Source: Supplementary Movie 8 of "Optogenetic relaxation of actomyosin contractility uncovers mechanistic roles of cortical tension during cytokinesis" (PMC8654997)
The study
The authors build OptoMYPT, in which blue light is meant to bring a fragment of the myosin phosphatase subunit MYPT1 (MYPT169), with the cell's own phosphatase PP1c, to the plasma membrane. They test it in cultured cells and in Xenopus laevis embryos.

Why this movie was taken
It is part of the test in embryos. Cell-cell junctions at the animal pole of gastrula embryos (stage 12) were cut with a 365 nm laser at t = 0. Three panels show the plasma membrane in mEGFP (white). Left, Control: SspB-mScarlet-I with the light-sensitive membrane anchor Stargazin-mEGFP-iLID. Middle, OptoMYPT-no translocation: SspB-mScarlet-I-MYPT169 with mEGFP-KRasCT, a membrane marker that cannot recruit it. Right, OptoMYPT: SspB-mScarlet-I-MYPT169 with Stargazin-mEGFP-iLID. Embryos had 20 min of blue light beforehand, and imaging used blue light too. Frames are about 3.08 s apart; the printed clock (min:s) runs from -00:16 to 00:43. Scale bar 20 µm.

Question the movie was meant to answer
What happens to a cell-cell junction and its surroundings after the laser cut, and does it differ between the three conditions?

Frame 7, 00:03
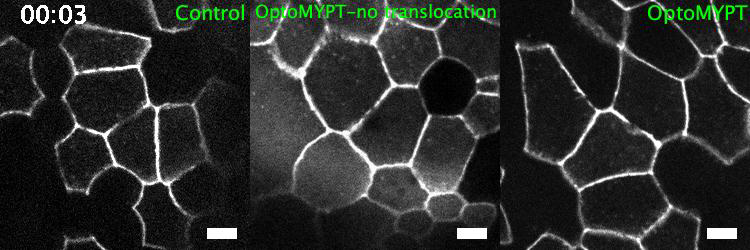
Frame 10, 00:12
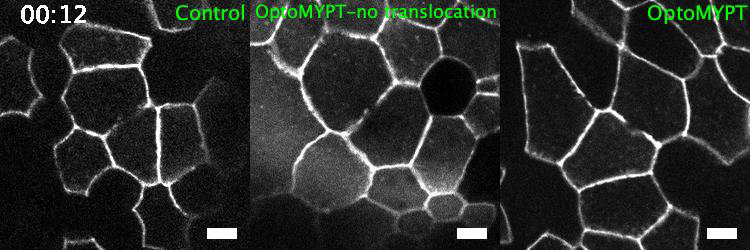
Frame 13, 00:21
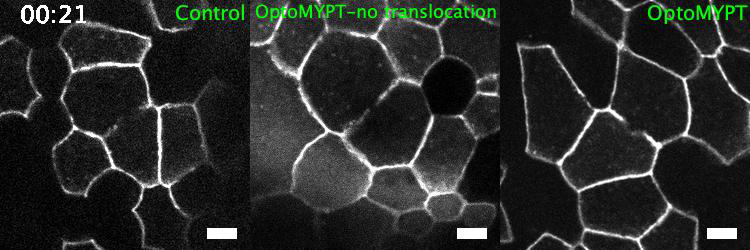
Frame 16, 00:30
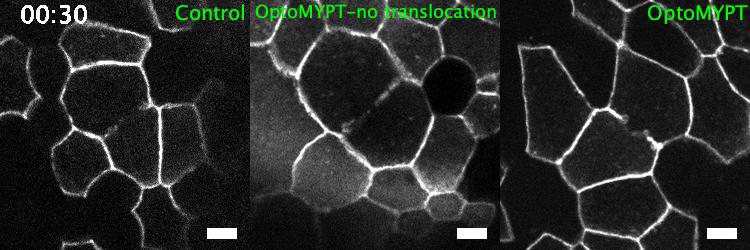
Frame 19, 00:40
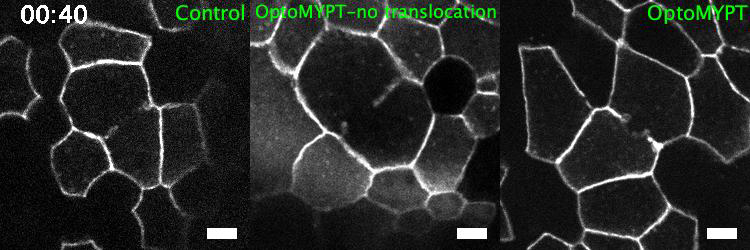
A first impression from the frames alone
MEGFP-KRasCT loss limited to the wounded cells could be charge- or calcium-driven release of the probe. Seen: diffuse mEGFP falls strongly in the two flanking cells while labelled neighbours do not dim comparably, and the stumps, whose membranes belong only to these two cells, also fade. Outer borders, which include a neighbour's membrane, mostly stay bright. Established: KRas-type tails are held partly by positive charge binding anionic lipids and can leave the plasma membrane when calcium rises or surface charge falls, whereas Stargazin spans the membrane. Inference: a wound calcium influx might strip this probe from the wounded cells, so the marker difference would explain why only this condition dims. It would also make stump fading and the late dark border partly probe loss and not membrane loss. Leakage, sinking and stretching remain alternatives, and the longer-lasting stump beside the faster vertex argues against a complete effect.

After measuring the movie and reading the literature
Cut cells lose a loosely held membrane label
In the one embryo field shown with a lipid-anchored label, both cells beside the laser cut lost close to half of that label within about 30 seconds, more than stretching explains, but the movie cannot tell a leak through the wound, movement of the cell surface, and calcium-driven release apart.

Cutting a junction asks a mechanical question, but it may also open the cells. In the middle panel of Movie 8, where mEGFP-KRasCT marks the membrane, both cells sharing the cut border darken from the frame of the cut. Their interiors are flat before it; by 33 s they hold 0.47 and 0.39 of the starting signal above the floor, with time constants near 17-23 s. The pair spreads 1.3-fold, yet signal times area falls to about 0.56. In the OptoMYPT field, marked by membrane-spanning Stargazin, the product stays near 1. Control dims mildly and could not be tested for content. So loss beyond stretch is seen in 2 of 2 cut cells, in one field; the cause is untested, because no second marker, calcium reporter, dye or z-stack exists.

Parts of the first reading fail. Stump fading is not a sign of this anchor: Stargazin stumps fade too, to under half of the intact border in Control by 15 s, and the lower KRasCT stump hardly faded until the last frame. Neighbours are not a flat reference: those above dim to 0.71-0.94, those at lower left brighten to 1.17-1.27, and a tilted border sharpens. The sheet changes height or tilt. Borders against an unlabelled cell, which should isolate membrane loss, fade nearly as much for an uncut neighbour.

What removes the probe? Darkness begins beside the cut and then takes in both cells, as escape through a wound would, though a local spot is seen with Stargazin too, and holes in cultured cells close faster than this loss. Calcium-driven release has precedent: KRAS4b leaves the membrane through Ca2+/calmodulin, and wounding raises calcium in these embryos, reaching neighbours at gastrula. Nothing here favours it over a leak or a sinking surface. My judgement: leak 40%, sinking or tilt 30%, calcium or charge 20%, bleaching or damage 10%.

The paper's Fig. 3h is this field and its overlay shows the dark pair, but the passages and captions read treat only displacement. The image of Supplementary Fig. 6 was not opened. Anchor is confounded with condition, embryo and recoil. Co-expressing a spectrally distinct spanning marker, a soluble dye and a calcium reporter would decide it. Until then the finding is a modest caution: in this field, KRasCT brightness in cut cells is not a safe measure of membrane.

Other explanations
1. Sinking, flattening or tilt of the cut cells out of the optical section, about 30%. For: upper cells dim and lower-left cells brighten from t=0, fuzzy borders sharpen, and this field recoils most. Against: outer borders of the pair stay visible and mostly sharp.
2. Calcium- or charge-driven release of the KRas tail (first reader), about 20%. For: Ca2+/calmodulin-dependent reversible KRAS4b departure is published (review); wounding raises calcium in Xenopus embryos. Against: one main support, stump fading, occurs with Stargazin and the lower KRasCT stump hardly faded until frame 20; the single-labelled-border test is ambiguous; gastrula calcium waves reach neighbours without matching loss here, though timing or level may differ. No interior rise is seen, but released probe could be diluted in deep cytoplasm.
3. Bleaching or direct damage by the 365 nm pulses, about 10%. Fits the local spot in all fields; continuing loss for 20-30 s needs continued exposure. General imaging bleaching is not supported: flat baseline and brightening neighbours.
4. Stretch dilution alone: not enough in this field (1.30-fold area, 44% content loss), enough in the OptoMYPT field.

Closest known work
Nearest: PMC12985287 (opened), a review stating that KRAS4b reversibly leaves the plasma membrane on Ca2+ influx in HeLa and HEK293 cells through calmodulin. Same: the KRas4b-type anchor. Differs: cultured cells, no wound. Left as new: only one field of probe loss from two cut embryo cells, cause unknown.
PMC10918254 (opened): wounded Xenopus embryos, calcium waves reaching neighbours at gastrula; no anchor comparison.
PMC7895973 (opened): UV-laser holes in MCF7 with GCaMP6s-CAAX; closure about 5-7 s; says rupture causes flux of molecules in and out and treats the CAAX probe as relatively immobile, which speaks somewhat against a leak of a membrane-bound probe.
PMC6424563 (opened): junction ablation in Xenopus gastrula with other markers; no probe loss in the passages read.
PMC9242647 (abstract only): hypoxia strips polybasic proteins from the membrane in Drosophila.
Ten searches found no paper on KRas-tail marker loss beside a cut junction; this is not proof of absence.

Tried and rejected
Border tracking around the unlabelled cell: first version lost the cell from frame 14; the repaired test is ambiguous. First stump line scans in Control and OptoMYPT missed the border, replaced by brightest-pixel windows. First segmentation leaked, and a floor of 18 was wrong because the unlabelled cell's centre is about 3; a check numbers use that wrong floor, so only its pattern is used and a check replaces them. Control content failed to segment. Nuclear contrast as a test for a soluble pool was confounded by borders except in the upper cell, where the slight dip (42 v 47) suggests no nuclear excess of soluble probe and so gives a large free pool no support. Frames differ throughout, so no repeated frames.

